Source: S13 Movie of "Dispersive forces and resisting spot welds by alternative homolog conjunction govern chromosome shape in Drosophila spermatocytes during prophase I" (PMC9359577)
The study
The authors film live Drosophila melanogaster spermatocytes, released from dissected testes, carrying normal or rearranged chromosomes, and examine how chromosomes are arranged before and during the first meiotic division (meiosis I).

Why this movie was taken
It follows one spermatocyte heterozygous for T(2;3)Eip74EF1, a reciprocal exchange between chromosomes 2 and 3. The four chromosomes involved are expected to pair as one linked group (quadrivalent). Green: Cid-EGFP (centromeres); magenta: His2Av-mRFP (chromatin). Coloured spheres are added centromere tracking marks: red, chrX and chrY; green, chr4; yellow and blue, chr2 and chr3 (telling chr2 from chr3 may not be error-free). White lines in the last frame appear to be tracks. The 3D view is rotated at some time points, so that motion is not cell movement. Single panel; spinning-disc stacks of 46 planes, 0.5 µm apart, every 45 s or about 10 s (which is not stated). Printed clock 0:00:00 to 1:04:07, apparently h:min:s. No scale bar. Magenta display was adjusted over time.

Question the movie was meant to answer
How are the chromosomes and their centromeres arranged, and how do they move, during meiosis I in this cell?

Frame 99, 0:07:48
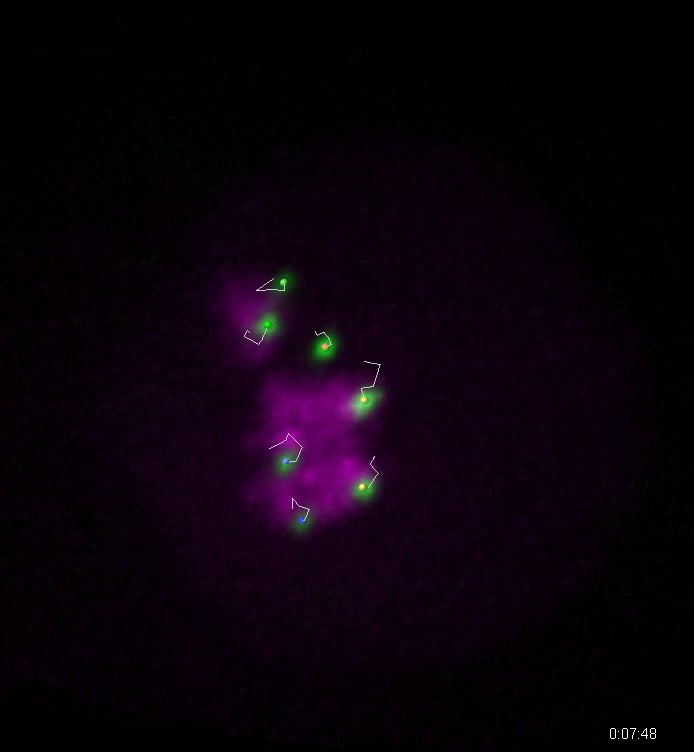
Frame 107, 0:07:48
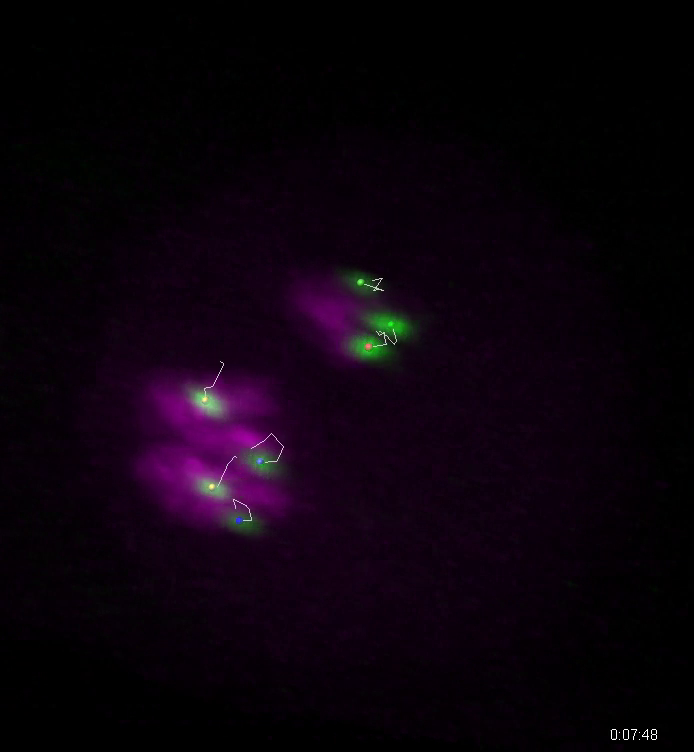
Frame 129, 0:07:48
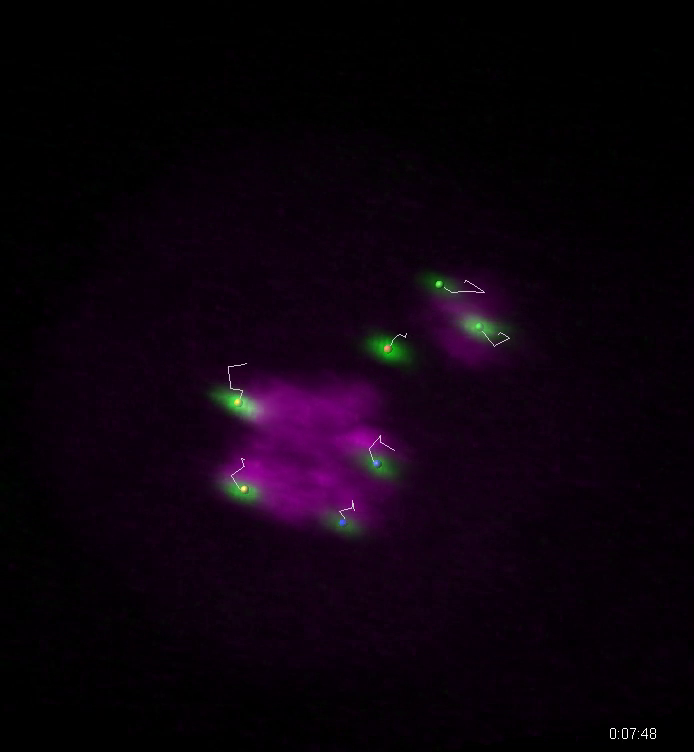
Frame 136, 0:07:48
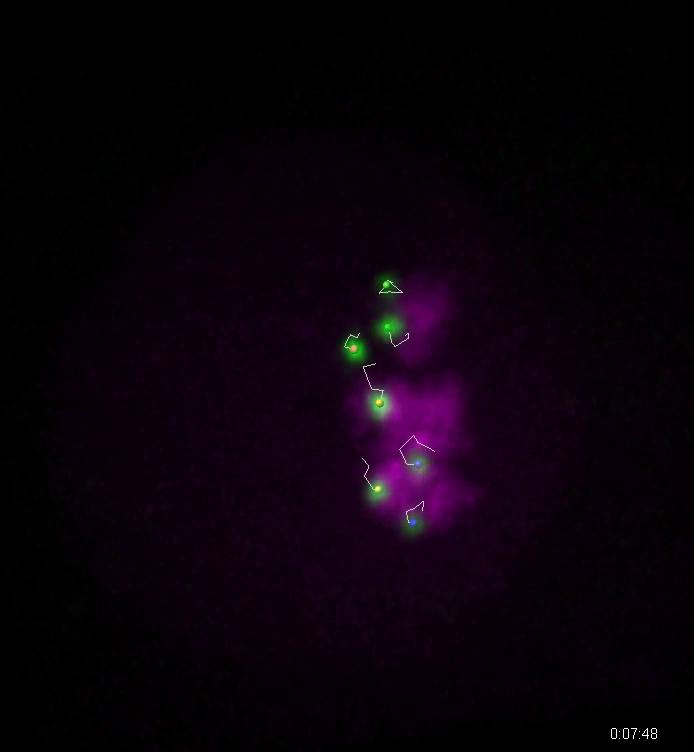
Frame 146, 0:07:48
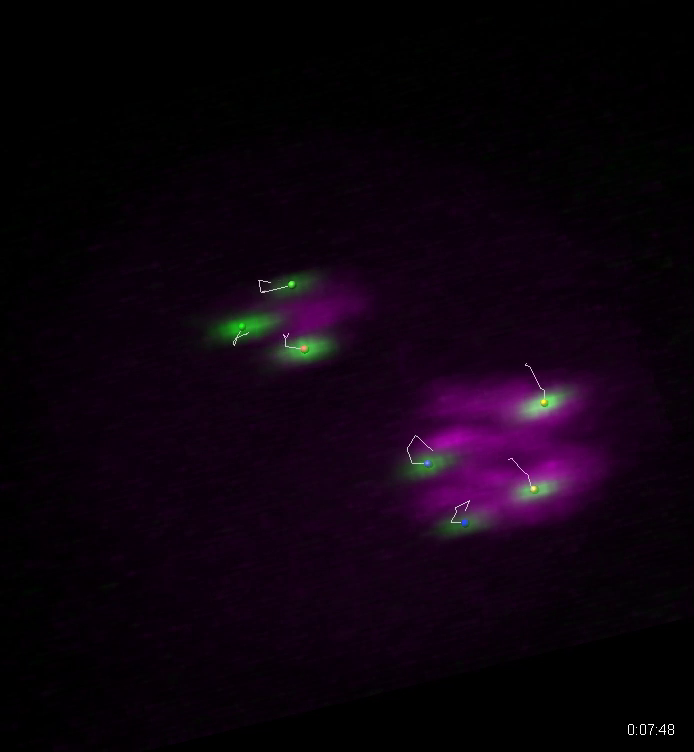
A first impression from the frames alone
Diagonally opposite centromeres of the prophase square end up at the same pole. Seen: at 7:48 the four centromeres sit near the corners of the condensed mass, with the yellow-marked pair on one flank and the blue-marked pair on the other, each with an upper and a lower member. Following sphere tints and tracks, the upper yellow- and lower (darker) blue-marked centromeres move to the X-Y-facing end between about 18:39 and 28:15. The lower yellow- and upper (paler) blue-marked ones hold the other end, and this sorting lasts into anaphase. Established knowledge: in an opened translocation cross, centromeres alternate around a ring, and diagonal partners going together is the alternate (balanced) pattern. Inference: if the corner order reflects the order around the quadrivalent, this cell is orienting in the alternate mode, which the notes left unresolved. Prophase geometry might then help predict the segregation class.

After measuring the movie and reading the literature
Diagonal centromere partners end at one pole
In this one fly sperm-forming cell with two swapped chromosomes, four linked centromeres start at the corners of a flat rectangle, and after one of them jumps across, the diagonal partners end up together at each end; the authors already plot this outcome, in colours that differ from the movie.

When an exchange between chromosomes 2 and 3 ties four chromosomes into one group, balanced gametes need the two normal ones to go one way and the two exchanged ones the other (alternate). In a ring that means diagonal partners travel together.

The limits first: normal and exchanged chromosomes carry no distinguishing label, the chromatin links were not traced, and this is one cell. Alternate segregation is therefore inferred.

The observation holds in that cell. The rotation at 7:48 gives a flat, convex quadrilateral, so the diagonals are real in 3D. At first the blue pair faces the X-Y side and the yellow pair the other. Pale blue crosses at about 16:39, returns for one frame and crosses for good by about 17:19. Dark blue then swings almost to the same end, a brief near-3:1 layout, and jumps back at about 18:59. By left-right order the diagonals share a side in 119 of 119 frames from 182; by distance they are the closest pairs in 10 of 10 sampled frames from 188, but not in 182, 184 or 186. Label-blind matching disagrees with the tracks in 0 of 142 steps, though with a modest margin at the key jump, and the dim dark-blue focus stays dim.

Alternate is plausible. The same re-sorting in a ftzRpl ring is what the authors call alternate, and the shades in S1 Fig fit their alternate key. But Eip74EF1 quadrivalents are mostly two domains joined at one place; if one swivels, adjacent-1 looks the same.

That early geometry predicts the class is not supported: of three other movies with traceable corner order, all ftzRpl, only S11 ends diagonally. In S9 edge neighbours go together; S8 goes 3:1.

S1 Fig already plots this cell with the jump and final sides. Figure and movie colour two centromeres differently: figure cyan is movie upper yellow, figure yellow is movie dark blue. The diagonals are unaffected, but the arrangement left behind would be adjacent-2-like by the movie and adjacent-1-like by the figure. Histone brightness is mixed: frames 1, 35, 71 and 88 favour the movie, frame 80 the figure, and others neither.

Overall: a true observation, largely published, with an interpretation these data cannot close. Distinct labels on chr2, chr3 and one exchanged arm, in many cells, would settle it.

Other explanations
1. Track swap, about 0.05. For: 73-97 px jumps, modest cost margin at 179-182, hand-corrected tracks. Against: 0 of 142 steps disagree, dim focus stays dim, S1 Fig tracks show the same jump.
2. Projection artefact, about 0.02. Against: the 3D fit is flat and convex.
3. Adjacent-1 in a swivelled chain, about 0.37. For: one-connection structure common in this genotype; authors say rectangles and kinked chains can be confused. Against: authors' shade code implies alternate.
4. Homologues wrongly assigned (adjacent-2 if homologues were the diagonals), about 0.08. The movie and S1 Fig do disagree: best fit maps figure cyan to movie upper yellow and figure yellow to movie dark blue (residual 0.08 at -7:00; 0.08-0.11 at 15:24; figure positions read by eye). Homologues lie on a short edge in the movie, a long edge in the figure; the diagonal pairs are the same in both. His2Av near the centromeres does not settle it: frames 1, 35 and 71 (one time point, different views) and 88 favour the movie's pairing (e.g. 167, 146 v 107, 84; 115, 126 v 69, 84), frame 80 fits the figure's (top 92 + left 81, right 64 + bottom 65), and frames 72, 75, 84, 86 do not separate the pairs.
5. Geometry foretells class, about 0.1. Against: S9 edge neighbours go together, S8 is 3:1, and the paper suggests the three 2:2 modes may be comparably frequent in ftzRpl.

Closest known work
PMC9359577 (opened; source and nearest): the same cell, its re-orientation and its 2:2 outcome are plotted; alternate by diagonal re-sorting is described for ftzRpl rings. Left as new: only that this Eip74EF1 outcome is diagonal in 3D corner order, and that movie and figure colour two centromeres differently.
PMC10825968 (opened): human translocation embryos; alternate means both normals or both derivatives together; class compared with quadrivalent asymmetry; no live geometry.
PMC9201810, PMC13400751 (not opened; listings): segregation frequencies in human blastocysts and yeast.
PMC9408970 (not opened; listing): scorpion achiasmate quadrivalent.

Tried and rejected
Label swap (label-blind matching, Cid brightness): none found. Projection artefact: rejected. All 24 figure-movie sphere pairings: two of four centromeres differ in colour. His2Av as a way to choose between the pairings: mixed, so dropped as evidence. Sphere tint in the movie was not taken as n or t. Could not be run: n/t labels, tracing of chromatin links, a second Eip74EF1 division.

